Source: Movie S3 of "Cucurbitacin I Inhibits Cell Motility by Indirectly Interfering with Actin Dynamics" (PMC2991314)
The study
The authors test what cucurbitacin I, a plant triterpenoid, does to cell movement and to the actin cytoskeleton, using cultured dog kidney (MDCK) cells, mouse melanoma (B16-F1) cells, Dictyostelium amoebae and purified actin.

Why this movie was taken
It follows single B16-F1 mouse melanoma cells, plated at low density on a laminin-coated dish at 37°C, at finer time resolution than a companion movie. It is phase contrast, with no fluorescent marker; grey levels reflect optical differences, not a labelled protein. There is one panel. The same field is filmed first without compound and then with 200 nM cucurbitacin I; the label at the top changes from "No compound" to "200 nM cucurbitacin I". One image was taken every 30 s. The printed clock (h:min:s) runs from 00:00:00 to 04:09:30, longer than the 48 min stated in the caption; the caption says cells were imaged for 3 h before addition. No scale bar is visible in the frames supplied.

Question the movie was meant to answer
Do the movement, edges or shape of the cells differ before and after the compound is added, and if so, how soon and in what way?

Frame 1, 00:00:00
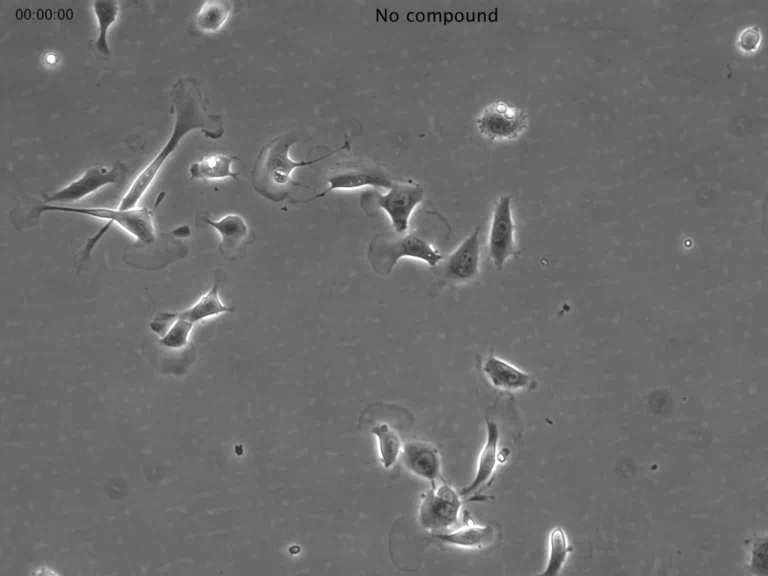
These B16-F1 melanoma cells are crawling machines built on actin, and most look polarised and spread before any compound is added. On laminin, B16-F1 cells are known to bind through integrins and to push out lamellipodia, thin sheets in which Rac and the Arp2/3 complex drive branched actin assembly against the membrane. Filaments must also be disassembled to resupply monomer, while myosin II helps pull the cell body forward and detach the rear.

Several cells here carry such sheets. A faint, smooth-edged fan spreads from the cell at the crossing of long processes, another from the lower cell of the pair beneath it, and a crescent surrounds much of the cell with the long branched tail. The fans are faint in phase contrast because they are so thin, whereas the thicker bodies are dark with bright halos. Narrow tails opposite some fans are probably trailing ends still stuck to laminin. The population is mixed: some cells are spindle-shaped, and a few are compact or rounded, so not every rounded cell later can be blamed on the drug.

One frame cannot show speed or protrusion. The untreated period will supply each cell's baseline, against which 200 nM cucurbitacin I tests whether edge turnover, shape and migration depend on what the compound disturbs.

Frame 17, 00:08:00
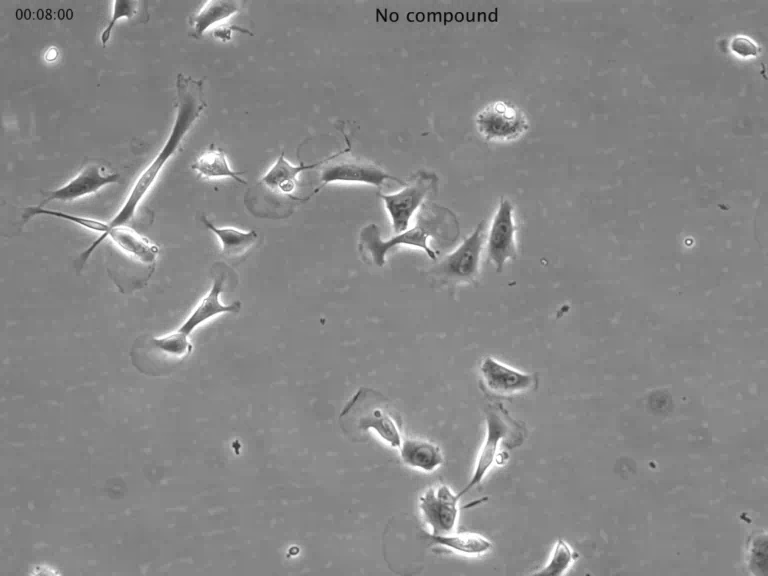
Untreated cells are rebuilding their edges within minutes, so actin assembly at the membrane and its disassembly are both fast before the drug. The cell with the branched tail loses its upper crescent between about 3 and 8 minutes, while a broad thin fan persists and enlarges below. It has redirected protrusion rather than stopped, probably as Rac and Arp2/3 activity shifts along its edge. Its tail stays anchored.

Retraction runs alongside. Beside the crossing processes, thick dark lobes shrink back into the cell within about 4 minutes, probably by myosin contraction and loss of adhesion, as its fan narrows and shifts. The tall spindle cell's flared end also narrows. In the pair below, both cells extend fans at opposite ends, stretching the link between them.

Bodies mostly move less than edges, and the granular rounded cell barely changes. Fan loss or narrowing alone therefore cannot count as a drug effect; failure to replace fans could.

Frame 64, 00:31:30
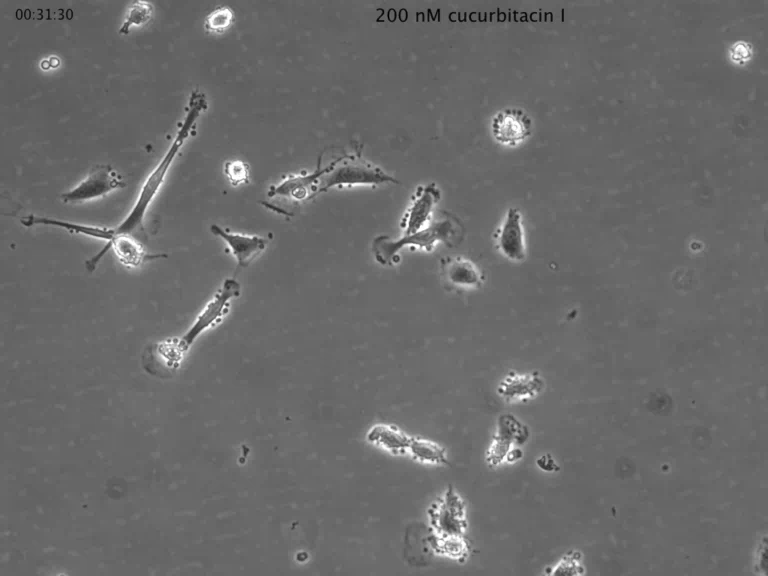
Within minutes of cucurbitacin I, these cells stop remodelling their edges and bleb. The label changes at 9 minutes, just after a blank image that probably marks the addition. By 11 to 12 minutes a small cell beside the tallest process has rounded, a spindle cell's tail has let go of the lowest cluster, and the first blebs bud. By 14 minutes blebs dot several cells, and by 20 minutes most. Pressure from myosin contraction probably lifts membrane off a weakened cortex; elsewhere cucurbitacin I is reported to stimulate Rho/ROCK [PMC5452965].

Then the population nearly freezes, and change at the cells over two minutes falls below half its untreated level by about 22 minutes. Many blebs hold their positions for over 10 minutes, whereas ordinary blebs retract in 1 to 2 minutes [PMC4632591]. Some fans collapse, and the branched-tail cell's shrinks to a dark strip beside it, but the Y-shaped cell's fan stays almost fixed and long processes remain stretched.

Lost fans are not replaced, the criterion set earlier. Arrested actin turnover fits, but phase contrast cannot tell over-stable from lost filaments. The speed argues against transcription through JAK/STAT3. Apoptotic blebs usually churn, which makes apoptosis less likely. No vehicle control is shown.

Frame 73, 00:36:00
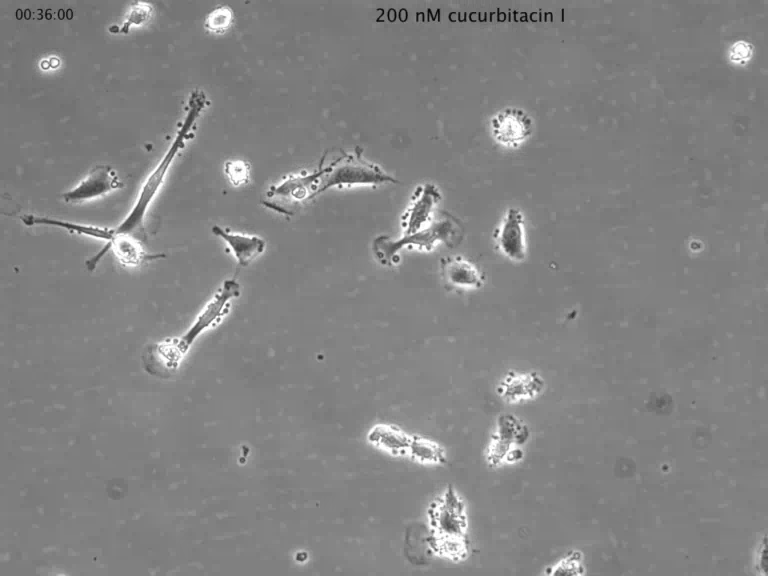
The cells stay almost arrested for these 4.5 minutes, an interval in which untreated cells lost or redirected whole fans. The fans of the Y-shaped cell and of the lower cell of the elongated pair keep nearly the same outline, without advancing or collapsing. Most blebs also hold their places, and no new fan appears.

Small changes continue. The triangular cell's blebbed corner pulls in slightly, and a new bleb stands out at the tip of the tallest process by about 35 minutes. Some tension or pressure therefore probably remains, but it does not restore crawling. A dark body beside the process of a cell at the upper edge of the field is no bleb: it drifts in from outside over about 3 minutes and lodges there.

Fans that neither grow nor dissolve fit stalled actin assembly and disassembly, as over-stable filaments would produce. A general energy shortage could look similar, and phase contrast cannot separate the two. Long processes stay stretched, so adhesion has not been broadly lost.

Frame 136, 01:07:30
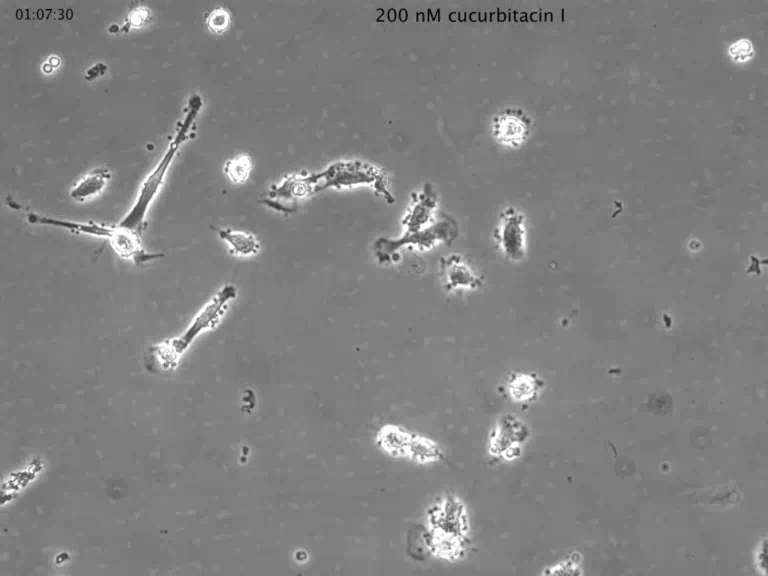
Protrusion stays blocked while the cells slowly draw in, so cucurbitacin I leaves a lopsided state: retraction continues without replacement. The triangular cell loses its lower corner by about 52 minutes and becomes a teardrop. The cell at the crossing processes loses its short lower branch by about 62 minutes, and its rounded body shifts slightly toward the base of the tallest process. The blebbed cell above the lower pair rounds up. Myosin tension probably pulls on edges that no longer grow, though gradual loss of adhesion could contribute.

The collapse is uneven. The fan of the elongated pair's lower cell shrinks and fades, and the Y-shaped cell's fan narrows only slightly. The two longest processes remain stretched. No new fan appears, and blebs still stud most cells. This qualifies the earlier "freeze": it was near-arrest with slow shrinkage. Stalled actin turnover still fits, but declining cell health could now contribute. Drifting bleb-like clumps might be shed fragments; their source is not visible.

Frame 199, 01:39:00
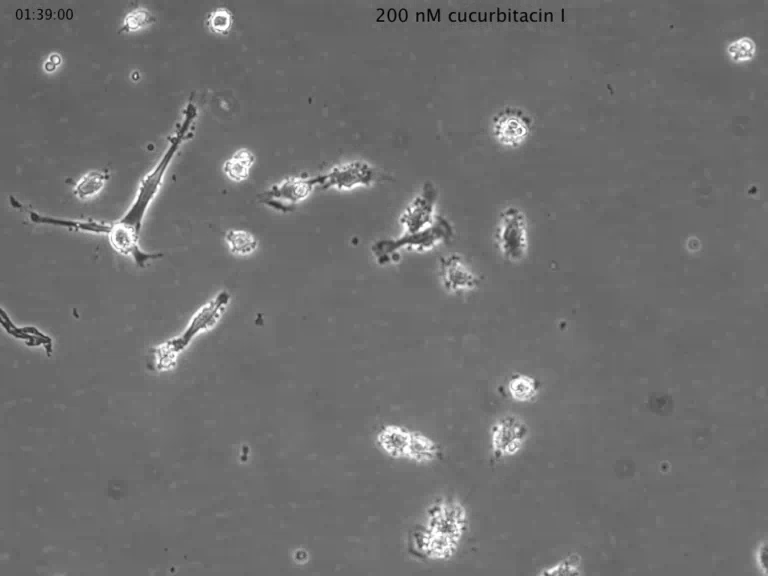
Retraction without replacement continues, and it now reaches structures that had held out. The Y-shaped cell's long-lived fan narrows to a darker, shrunken edge by about 80 minutes, so this actin sheet was persistent but not permanent. The teardrop cell draws up gradually and is nearly round by 80 minutes, keeping only a thin strand where its pointed tail had been. Between about 80 and 90 minutes the tip of the tallest process pulls back slightly and also leaves a thin strand beyond it. Both are probably retraction fibres still stuck to laminin, as sites of adhesion give way under tension.

The upper tip of the elongated pair also creeps inward steadily over the whole interval. Elsewhere change is slight: one rounded cell becomes lobed, while most cells keep their blebs and positions. No new fan appears, so protrusion has not recovered 90 minutes after addition. Failing actin turnover or declining viability could both explain this late shrinkage. Passing clumps come and go without following the cells' own changes.

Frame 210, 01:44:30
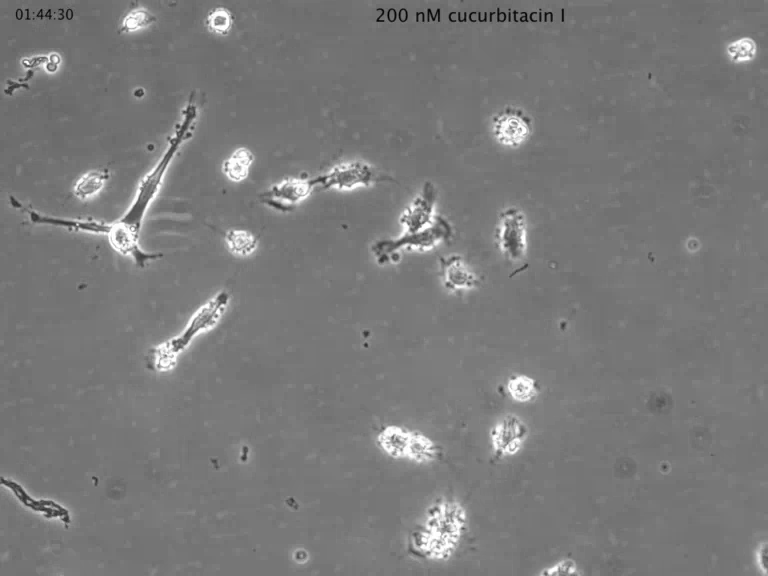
The attached cells remain almost arrested over these 5.5 minutes, since the late retraction is too slow to show in so short a time. The two longest processes stay stretched, the Y-shaped cell's shrunken edge does not re-expand, and most blebs keep their places. At most, the lobed rounded cell becomes slightly more compact. Beside a small rounded cell below it, the strand left by its former tail now stands out more clearly with a few others. These are probably retraction fibres, membrane tethers still fixed to laminin, made easier to see by a slight focus or lighting change.

The only fast movement is passive: a rope-like body and several small clumps travel the same way at similar speed, as material carried by fluid would. The cells hold their positions meanwhile, so enough adhesion survives to anchor them. Loss of attachment therefore cannot by itself explain the halted crawling. Protrusion is still missing, consistent with stalled actin turnover, but stillness alone cannot show whether the cells remain viable.

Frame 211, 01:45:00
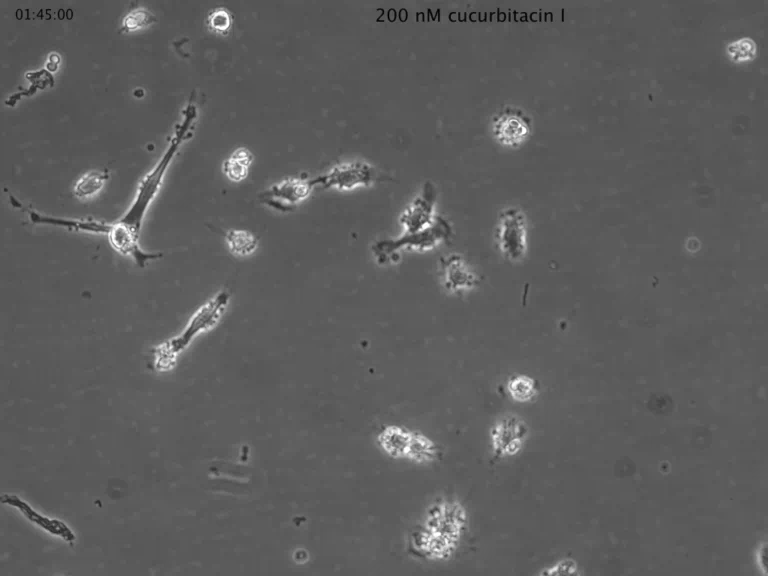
The attached cells do not visibly change over these 30 seconds. The long processes stay stretched, blebs keep their places, and the Y-shaped cell's shrunken edge neither grows nor withdraws further. So short an interval adds little alone, since even an active B16-F1 lamellipodium would probably advance only a micrometre or two. It does extend the near-arrest, with protrusion still absent more than 90 minutes after the compound was added.

One strand beside the small rounded cell remains visible although the whole field has dimmed, which modestly supports a retraction fibre still held on laminin. The pale bands beside the crossing processes vanish while the cell's outline stays the same, so they were probably blurred drifting material rather than a collapsing fan. Loose clumps and the rope-like body still shift and turn while the cells stay anchored, so that motion remains passive. Stalled actin turnover still fits, but viability remains untested.

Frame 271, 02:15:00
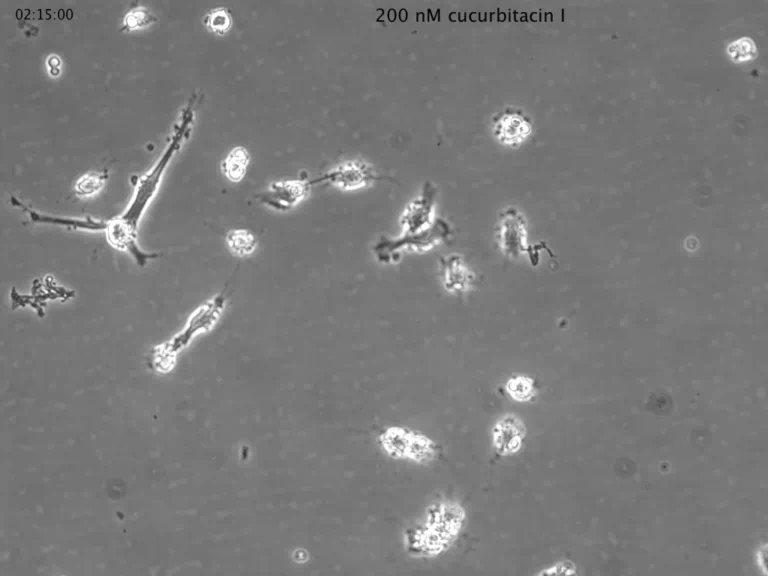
Near-arrest continues for another 30 minutes with slow further contraction, and protrusion has not recovered two hours after cucurbitacin I. The long crossing processes remain stretched, the upper linked cells keep their bridge, and no new fan appears. In the elongated pair below the crossing-process cell, the upper tip draws back gradually through the whole interval and leaves thin strands beyond it, probably retraction fibres still stuck to laminin. The body of the crossing-process cell also creeps toward the base of the tallest process by a few per cent of its width every ten minutes. Crawling would need a leading fan, and there is none, so the body is probably being hauled by tension between arms that stay anchored.

A dark bump on the tallest process is not a new bleb. A clump drifts in from open space from about 112 minutes, reaches the process at 117 and sticks there without altering its outline. Adhesion and tension therefore seem to outlast actin-driven protrusion. Stalled filament turnover still fits, but declining viability is not excluded.

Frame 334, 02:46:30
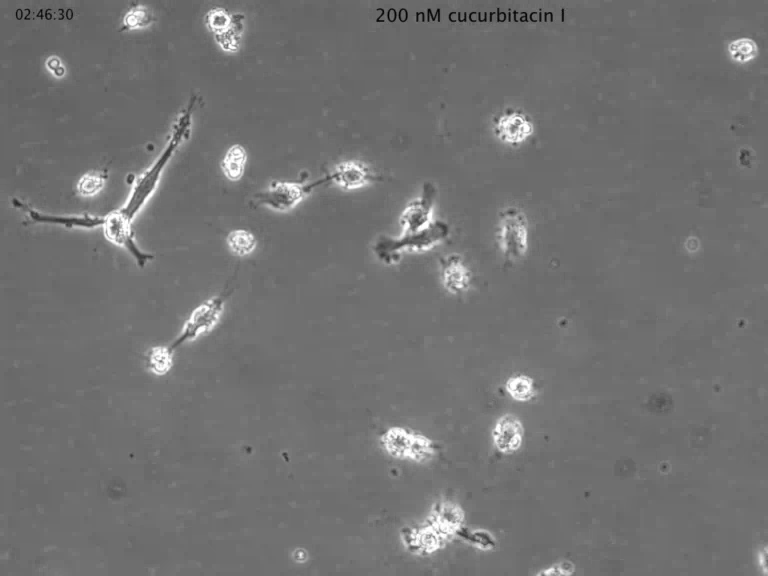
Contraction without renewed protrusion continues, now most clearly in the elongated pair below the crossing-process cell. From about 145 to 150 minutes its lower cell rounds up, and by 166 minutes the thick link between the two bodies has thinned to a narrow dark strand, while the upper cell becomes more compact. The bodies barely change position, so cytoplasm is probably drawn into them from the link by cortical tension rather than the cells crawling apart. Fine strands still extend beyond the upper tip, supporting the earlier reading of retraction fibres held on laminin.

Elsewhere the near-arrest holds: the long processes stay stretched, the upper pair keeps its bridge, and the clump on the tallest process stays stuck. The crossing-process cell's body creeps a little further toward that process. A granular clump lodges against a rounded cell at the upper edge by about 145 minutes, and a dark one appears against the lowest cluster by 166. Both are probably drifting material that stuck, not new protrusions. Slow rounding fits stalled actin turnover, but declining viability would look similar.

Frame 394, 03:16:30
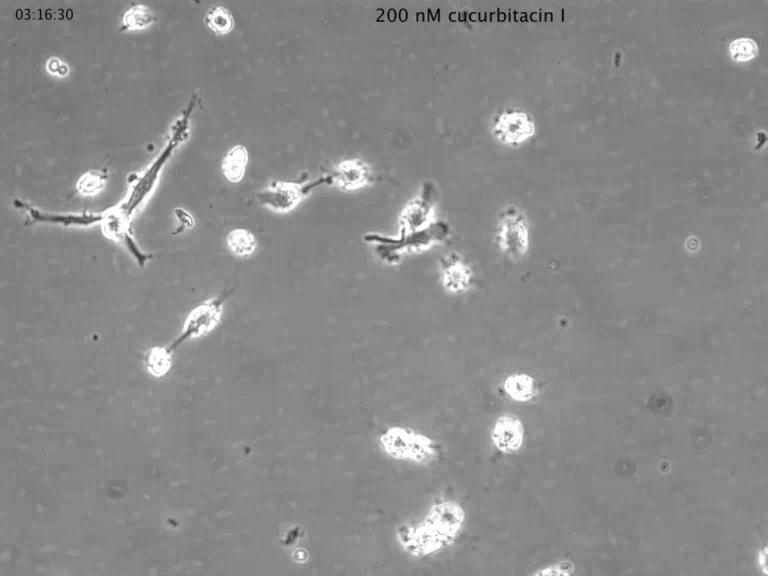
The cells stay in near-arrest, still contracting slightly and showing no recovery of protrusion about three hours after cucurbitacin I. In the elongated pair, the narrow link holds rather than snapping and lengthens slightly as the upper cell's lower end draws in, so rounding has slowed but not stopped while both bodies stay anchored. The tallest process gradually becomes more slender between its thicker base and its beaded tip, while the tip draws back only slightly. Tension is probably drawing cytoplasm out of a process still held at its end, though slow loss of volume could look similar. The bridge of the upper linked pair also looks thinner and more knotted late on, but field brightness changes then too.

The dark rod lying across the Y-shaped cell by 196 minutes is probably drifting material, not a revived process: it appears within 5 minutes, after a similar rope-like body was passing. The clumps on the lowest cluster and the upper rounded cell have come away without reshaping either, supporting their reading as passive material. Stalled actin turnover still fits; viability remains untested.

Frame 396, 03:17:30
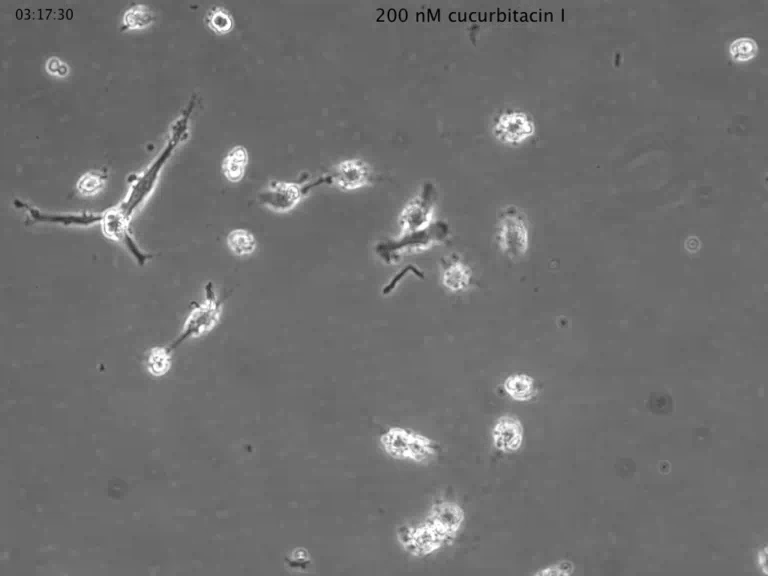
The attached cells stay arrested over this minute, and what moves is loose material carried past them. The dark rod lying across the Y-shaped cell slides off within 30 to 60 seconds and ends up free and bent below it, while the cell keeps its shrunken edge and arms. This confirms that the rod was passive material and not a revived process.

The upper cell of the elongated pair now seems to bear a dark spike, but it probably has not protruded. A curled fragment beside the crossing-process cell drifts toward it over the first 30 seconds, and the spike appears in the next 30 as that fragment vanishes from open space. The cell body, its link and its fine strand otherwise hold their shape.

The cells therefore remain anchored under whatever flow carries the debris, with protrusion still absent. Stalled actin turnover still fits, but one minute cannot test viability.

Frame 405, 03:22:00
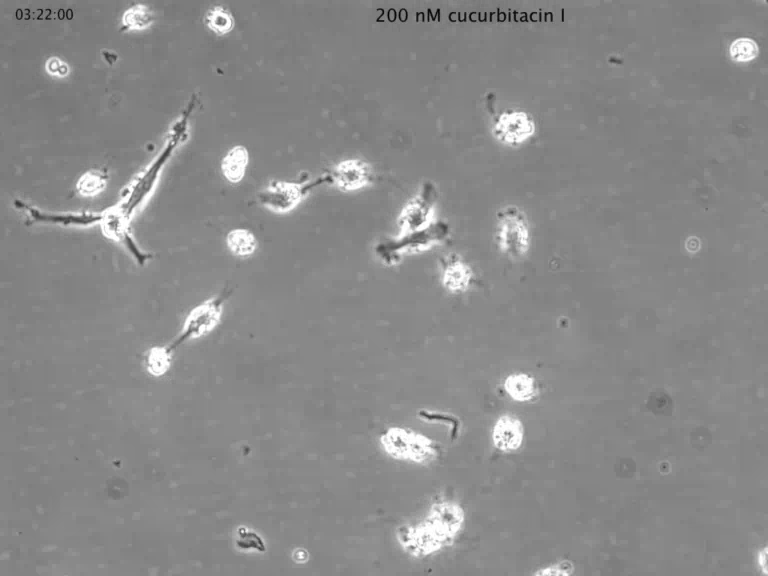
The attached cells remain arrested over these 4.5 minutes, with no renewed protrusion more than three hours after cucurbitacin I. The elongated pair keeps its thin link and the fine strand at its upper tip. The long crossing processes stay stretched, and the Y-shaped cell's shrunken edge neither re-expands nor withdraws further.

The dark spike on the upper cell of the elongated pair was passive material, as suspected: within 30 seconds it lies on the cell's other side, then tumbles away, leaving the cell's outline intact. The clump stuck on the tallest process slides toward the cell body over about 2 minutes while the process keeps its shape, so it is only loosely held. A dark fragment beside the uppermost blebbed cell also drifted there from above, so it is not a new process. The bent rod and the free fragments travel the same general way at different speeds, probably carried by fluid at different heights.

Contact with this material dislodges no cell, so anchorage persists. Stalled actin turnover still fits, but the lack of even small shape changes leaves viability just as uncertain.

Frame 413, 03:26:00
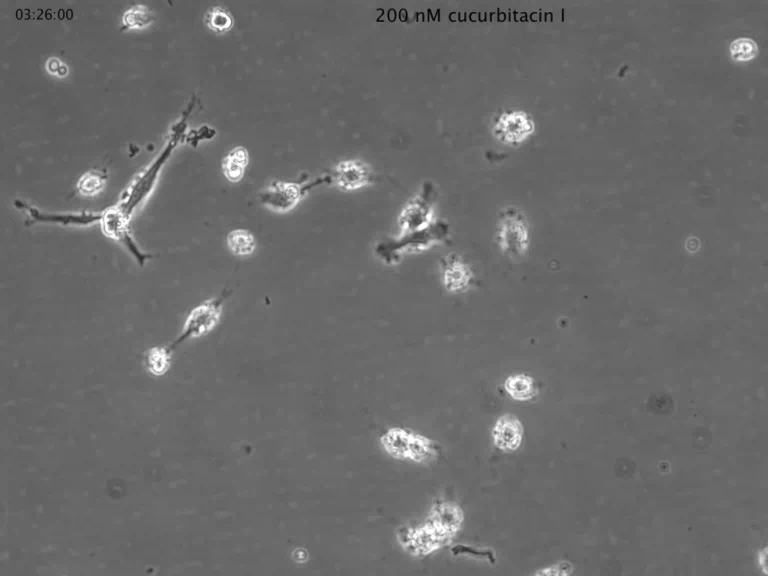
The attached cells remain arrested over these 4 minutes: no fan or new process forms more than three hours after cucurbitacin I, and anchorage holds. The elongated pair keeps its thin link and upper strand, the Y-shaped cell keeps its shrunken edge, and all the long processes stay stretched.

The tallest process now seems to carry a knobbly side branch, but the cell did not grow it. A dark clump drifts in from above, overlaps the process near its tip by 03:25:30, and lies beside it 30 seconds later, while the process keeps its outline. The bent rod likewise brushes the lowest cluster and passes on within about 2 minutes, and the fragment beside the uppermost blebbed cell slips around to its far side. Neither displaces the cells.

The oval rounded cell looks more clearly two-lobed at the end, but the field dims at the same moment, so this is probably not a shape change. Stalled actin turnover still fits, with viability unresolved.

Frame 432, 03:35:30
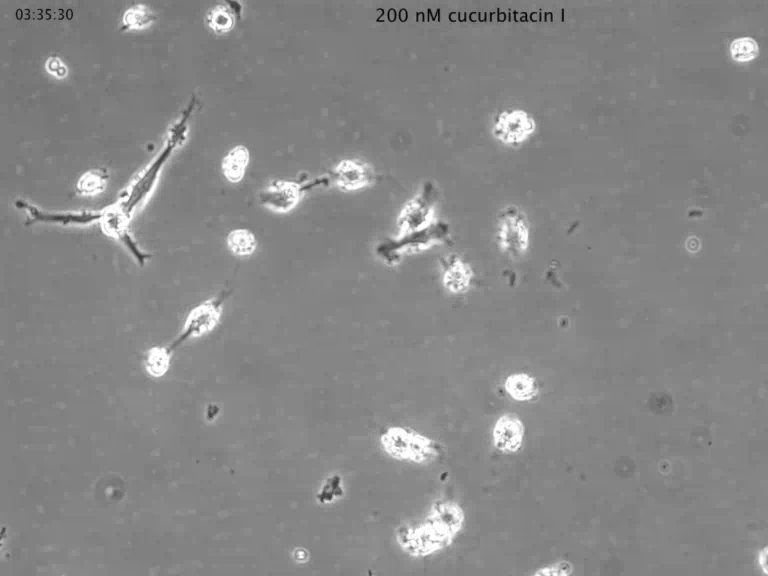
The attached cells remain arrested for another 9.5 minutes, with no fan or new process almost three and a half hours after the first frame. The elongated pair keeps its thin link and upper strand, the long processes stay stretched, and the Y-shaped cell holds its shrunken edge. This interval is longer than the untreated cells needed to rebuild whole fans.

The apparent side branch on the tallest process was passive material: the clump leaves within 90 seconds, touches a rounded cell by 03:29:00, then passes the elongated pair without reshaping any cell. The older clump that had slid along the same process now sits near its base and becomes harder to make out, and the process keeps its outline there too. The oval cell's two lobes look less distinct as the field brightens, supporting lighting rather than shape change.

Anchorage therefore outlasts crawling. Stalled actin turnover still fits, but dead or dying cells could also stay attached like this.

